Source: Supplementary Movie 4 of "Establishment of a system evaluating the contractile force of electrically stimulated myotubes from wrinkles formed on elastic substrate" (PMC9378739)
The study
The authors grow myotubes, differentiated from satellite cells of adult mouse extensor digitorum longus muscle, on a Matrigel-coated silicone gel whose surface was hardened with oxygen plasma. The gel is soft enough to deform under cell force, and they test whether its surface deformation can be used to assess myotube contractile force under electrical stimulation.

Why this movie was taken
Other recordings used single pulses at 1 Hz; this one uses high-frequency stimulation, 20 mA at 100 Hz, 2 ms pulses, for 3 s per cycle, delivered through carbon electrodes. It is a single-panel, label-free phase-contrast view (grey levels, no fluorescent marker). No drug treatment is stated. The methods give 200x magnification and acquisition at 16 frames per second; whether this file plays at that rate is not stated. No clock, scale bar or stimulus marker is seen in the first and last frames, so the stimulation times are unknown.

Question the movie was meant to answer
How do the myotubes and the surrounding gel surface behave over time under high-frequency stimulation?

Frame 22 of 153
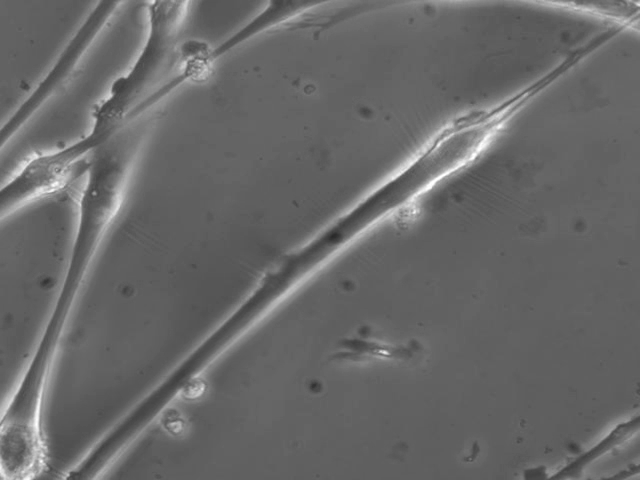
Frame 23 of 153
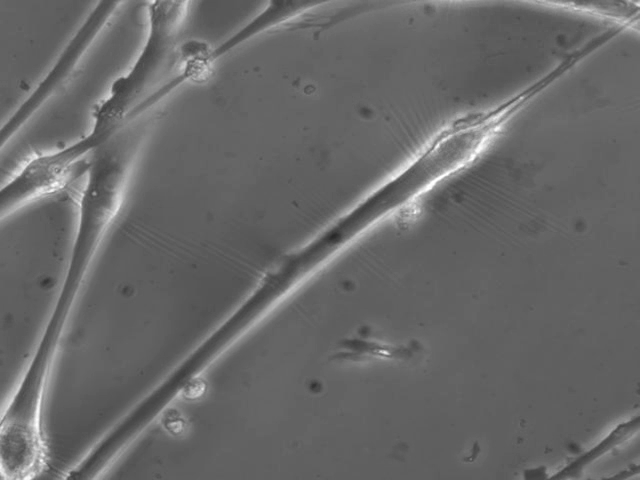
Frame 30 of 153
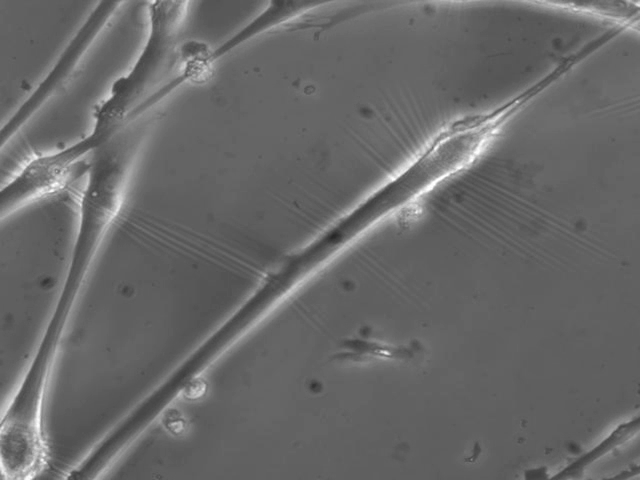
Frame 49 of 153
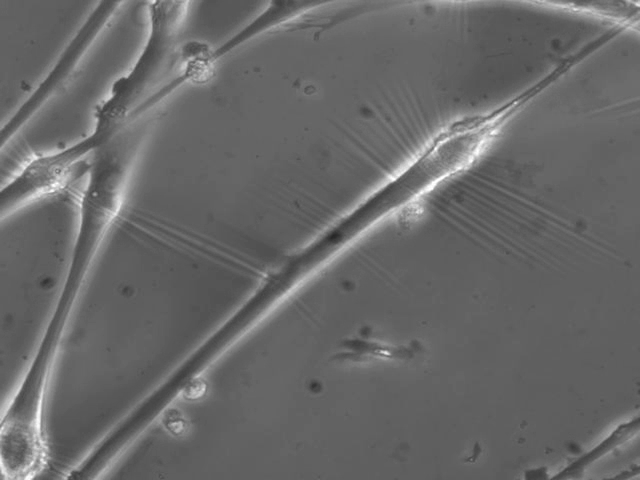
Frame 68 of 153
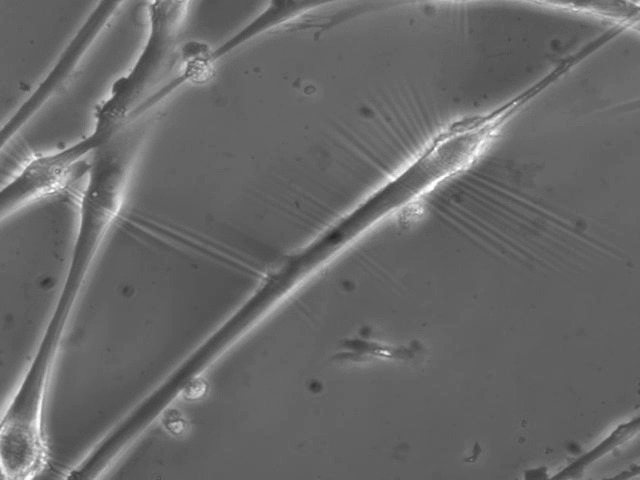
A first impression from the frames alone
Folds appear and vanish near the same cell displacement, about half of peak, leaving a long fold-free recovery. Seen: first open-gel folds rise at frame 22 and the last ones beside this cell vanish at frame 91, near the same tail displacement by the earlier notes. The gel then stays flat while the cell creeps outward to frame 153. Inference: the stiff skin buckles at a roughly fixed local compression with little hysteresis, even after a long hold in which folds coarsened. Fold length would then be a thresholded readout that misses substantial sub-threshold deformation and makes relaxation look faster and more complete than it is. One-frame sampling at both edges limits how tightly the match can be stated.

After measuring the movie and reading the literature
Gel folds vanish before the muscle cell relaxes
When a stimulated muscle cell stops contracting, the folds it made in the soft gel fade from view within a few frames while the cell is still a third to a half displaced and goes on relaxing for seconds; whether folds appear and vanish at one fixed displacement cannot be settled here, because the answer changes with the point that is tracked.

A myotube driven at high frequency shortens, and the stiff skin of the gel beside it buckles into folds. The first reader proposed that folds appear and vanish at nearly the same displacement, about half of peak, with little hysteresis, leaving a long fold-free recovery. The tests that would settle this, local gel strain and faster frames, are not available: the tail jumps from 11% to 46% of its peak within one frame at onset.

The fold-free recovery is real. In 3 of 3 gel regions no folds are detected from frame 91, when 10 of 10 tracked points are still displaced by 34-75% of plateau; by frame 153 they are within 1-14%. Far gel specks stay within about 0.2 px, so this is not drift. In Movie 1 the same order is seen in 6 of 6 complete twitches: folds at 5% or less while nearby points are 17-41% displaced. Faint folds below about 5-9% of plateau could still be hidden by video compression.

The threshold match is mixed. The tail fits well (0.49 and 0.50 of peak at 5% fold amplitude). At 10% amplitude, 7 of 10 points agree within 0.1 for the lower region but only 3 of 10 for the left region. The widened end, named in the claim, does not agree (0.72 and 0.49), and two gel points differ in the opposite direction. 'About half of peak' does not carry over to Movie 1, where folds are present at 17-36% on loading in 7 of 7 twitches.

'Little hysteresis' is not supported for amplitude. Folds grow 1.6-2.0 times between frames 30 and 80 in 3 of 3 regions. Eight of ten points change by 16% or less, but two near the folds grow 1.21 and 1.41 times, so the growth may partly follow local displacement. A needle held on a fixed cell gave only about 5% further growth, which does not favour gel creep. The cause is untested.

That such folds need a minimum strain is known: a paper on the same family of gel gives about 1% and extinction below 10 Pa. The source paper plots wrinkle length in tetanus, never displacement, threshold or hysteresis. Its plotted curve keeps a residue after release, against the inference that it makes relaxation look complete. In my imitation of the index such a residue lay almost wholly on displaced cell outlines, not gel folds. What remains is a modest caution: in this one tetanus and one twitch movie, folds recover faster than the cell.

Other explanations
1. Fixed local threshold with little hysteresis (first reader). About 15%. For: tail matches at 5% amplitude in two regions; 7 of 10 points within 0.1 at 10% (lower region). Against: 3 of 10 in the left region, widened end fails, gel points disagree in sign, amplitude loop, and Movie 1 onset well below half. It cannot be excluded, because the threshold is one of local strain and that was not measured.
2. Detection or compression floor: folds shrink smoothly and drop below what the compressed video keeps. About 15% as the whole explanation, likely a contributor. For: 2-9% template residue after f91 in the lower and upper regions. Against: the left region falls to under 5% at f91 and about 0 by f100 while points are still displaced, and onset folds of similar size are detected at f22-23.
3. Drift or focus change faking the residual displacement: rejected. Two far gel specks stay within about 0.2 px.

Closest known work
Nearest: PMC9010416 (opened at search words). Same family of oxygen-plasma silicone gel; critical strain about 1%, square-root amplitude law, wrinkles extinct when mean traction is below 10 Pa. Same: wrinkles are a thresholded readout. What is left as new: only the timing in tetanus, that is, folds gone while the myotube is still relaxing, and folds growing during the hold.
PMC9565707 (opened at search words): simulated elastic film; uniaxial loading and unloading follow the same path and the surface flattens. Differs: no cells, no hold, no creep.
PMC9378739 (source, opened): wrinkle length in tetanus, no displacement.
PMC10427763 (listing only, a check, not opened): myotube contraction by image velocimetry; no wrinkles in the listing.

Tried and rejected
First tail track clipped at its 16 px search limit; redone wider. Plain bandpass energy left a constant residue; replaced by oriented filters with an orthogonal control and skeleton length. Gel specks as strain gauges: three were tracked but move only 0.7-2.3 px and disagree. Movie 1's lower region: noisy baseline and strong orthogonal signal, not used. Movie 2 needle and cell-mark trackers jumped between features. Movie 3 overlay counts had a constant offset of about 4,100 px at rest, not used. Searches for time-dependent wrinkling and wrinkle-assay thresholds gave nothing closer.

